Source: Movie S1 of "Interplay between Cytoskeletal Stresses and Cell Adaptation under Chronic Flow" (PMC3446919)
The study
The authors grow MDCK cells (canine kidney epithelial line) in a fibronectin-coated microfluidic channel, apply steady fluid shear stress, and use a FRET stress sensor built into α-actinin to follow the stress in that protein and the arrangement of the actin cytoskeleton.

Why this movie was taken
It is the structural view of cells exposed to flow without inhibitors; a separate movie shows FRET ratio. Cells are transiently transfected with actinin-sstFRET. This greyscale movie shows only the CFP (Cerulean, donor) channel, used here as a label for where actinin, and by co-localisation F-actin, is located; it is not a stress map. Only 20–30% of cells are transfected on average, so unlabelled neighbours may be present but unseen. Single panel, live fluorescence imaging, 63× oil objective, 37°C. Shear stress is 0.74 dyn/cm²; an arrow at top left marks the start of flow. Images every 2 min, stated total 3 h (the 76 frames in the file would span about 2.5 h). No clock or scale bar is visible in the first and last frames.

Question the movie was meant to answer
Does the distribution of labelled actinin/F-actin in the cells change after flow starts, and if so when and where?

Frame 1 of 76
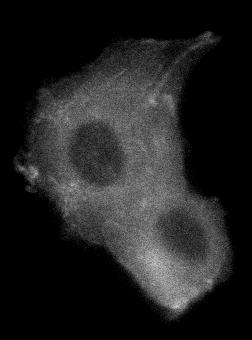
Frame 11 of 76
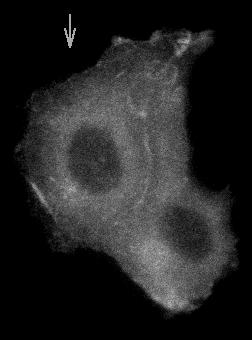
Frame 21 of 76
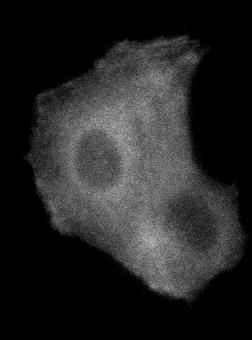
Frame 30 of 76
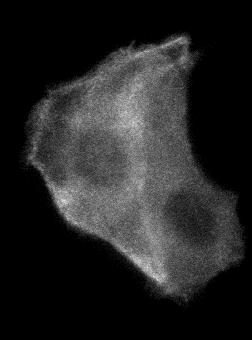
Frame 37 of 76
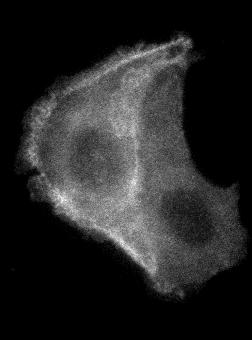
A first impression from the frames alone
Two-step reorganisation: actinin structures are lost in several places soon after flow starts, then rebuilt at the margin. Seen: by frames 13-18 the protrusion ruffles, the seam and most of the straight edge bundle present at frame 11 are faint or gone, and actinin looks diffuse. Around frames 18-22 the outer margin is outlined clearly, yet no strong cable is present. Bright margin patches start at about frames 22-26. A focus shift could explain the loss at frames 13-16, but less easily the later stretch where the edge is resolved and structures are still missing. Inference: shear may first release crosslinked actinin into a soluble or fine-mesh pool, then a slower pathway, possibly RhoA and myosin, bundles it at the edge. The delayed gain would then follow an active disassembly phase and not mere slowness.

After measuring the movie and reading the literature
Actin-linked structures fade, then cell edge brightens
Minutes after gentle flow starts, fine actinin-labelled structures in one pair of kidney cells fade and bright bands later grow at the cell edge, a sequence the authors already describe, but much of the early fading cannot be told apart from a change in focus or cell height.

The tests that would settle this claim cannot be run: there is no z-stack, no FRAP, no separate actin probe, no mock flow onset, and no second untreated flow movie. Everything below concerns one pair of MDCK cells.

What is seen is a fade followed by a rebuild. Between frames 12 and 15, 4 of 4 scored sites lose contrast (39-59%), across both cells, and the whole-image fall (frames 11-14) is the largest of 73 three-frame changes in the movie; the static and gadolinium movies reach only 16% and 19%, though those cells had little fine structure to lose. Fluorescence is steady and unsaturated there. From about frame 23 a corner patch and later edge bundles brighten.

Several measurements go against reading the fade as disassembly. Blurring frame 11 by 3 pixels reproduces all four sites at frames 14-16. Meanwhile a free margin broadens as both nuclear rims sharpen, strongly in the upper cell and slightly in the lower. I infer that the focal plane rose relative to the cells or the cells grew taller. The margin returns to its pre-flow width only at frame 22, and the upper nuclear rim not until frame 26. At frames 22-23, 3 of 4 sites are still low, all in or beside the larger cell; the lower cell has recovered. Only 1 of 4, the protrusion, is clearly below its own pre-flow range. The dorsal ribbon had ended before the arrow, and the seam fell further before flow than after it.

In the larger cell, label also shifts toward the nucleus: perinuclear-to-peripheral ratio rises from about 1.8 to 2.4, which in-plane blur does not give, although a plane change might.

The source paper already reports this sequence in these cells: contraction with a perinuclear ring, dissociation of actin, then peripheral reassembly, drawn in Fig 7, with Rho discussed. One other cell in Fig 3b loses fibres under flow. By eye, Fig 2e panels match frames 10, 12, 14 and 19, so most of the loss is present by t3, slightly before the paper's wording; that small timing point is what remains new. The nearest independent paper opened, PMC5140269, describes a calcium-driven actin reset in sheared MDCK cells, with a ring lasting only a few minutes.

Actinin release, RhoA and myosin are untested here. Verdict: the fade and rebuild are partly confirmed; the two-step release mechanism cannot be judged; the core is already in the source paper.

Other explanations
(a) Focus shift or mechanical settling at pump start as the main cause of the loss, about 35%. For: margins broaden while 2 of 2 nuclear rims sharpen; blur matches 4 of 4 sites at 14-16; upper rim stays sharp to frame 25. Against: 3 of 4 sites low at 22-23 when the margin is at its pre-flow width; the collar is stronger in 1 of 2 cells (nucleus/cytoplasm ratio 0.59 -> 0.75 upper, 0.50 -> 0.53-0.61 lower). (b) Spontaneous end of a ruffling episode as main cause, about 20%. For: ribbon gone before the arrow; seam fell more before flow; bundle and lower cell stay within their pre-flow ranges at 22-23. Against: 4 of 4 sites fall together, the largest of 73 changes in the movie. (c) Calcium-driven actin reset with perinuclear ring as contributor, about 20%, untested in this movie. For: Fig S1 shows flow-evoked Ca2+ in MDCK within about 1 min; ring plus cortical loss is known in sheared MDCK. Against: that ring lasts a few minutes and stress fibres are spared; here the collar lasts frames 14-23. (d) Bleaching, saturation, splicing: under 3%. Categories overlap, so these do not sum to 1.

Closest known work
PMC3446919 (opened, read in full): the same cells and the same dissociation-then-peripheral-reassembly sequence. What is left as new: only that most of the apparent loss falls between t2 and t3 (1 cell pair, confounded by focus) and the focus check itself. PMC5140269 (opened, passages): nearest independent paper; shear of 10-20 dyn/cm2 on MDCK gives a calcium-linked perinuclear actin ring for a few minutes; ionomycin also lowers cortical actin, reversing within about a minute; INF2-dependent; cites the source paper; stress fibres much less affected. Differs in shear size, reporter, reversal speed and no slow peripheral rebuilding. PMC5864927 (opened by keyword, no match; abstract read): actinin force and calcium in astrocytes under shear pulses. PMC12868199 (not opened, abstract only): calcium/INF2 perinuclear actin rim.

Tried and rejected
Bleaching, saturation, splicing: rejected. Uniform 2-D blur for the whole interval: does not fit sharper nuclear rims or 3 of 4 sites at frames 22-23, but focal shift is not rejected as a main cause at 14-21. Ribbon loss as a flow effect: rejected, it ended before the arrow. My earlier use of frame 21 as focus-recovered, and of 'both cells' for the post-recovery loss: withdrawn after a check. Upper-nucleus segmentation failed after about frame 29 and was not used there. Left-edge width was dominated by lamella shape and not used. The structure index detects the visible ruffles and late cables, but S3 and S5 have little structure to lose.

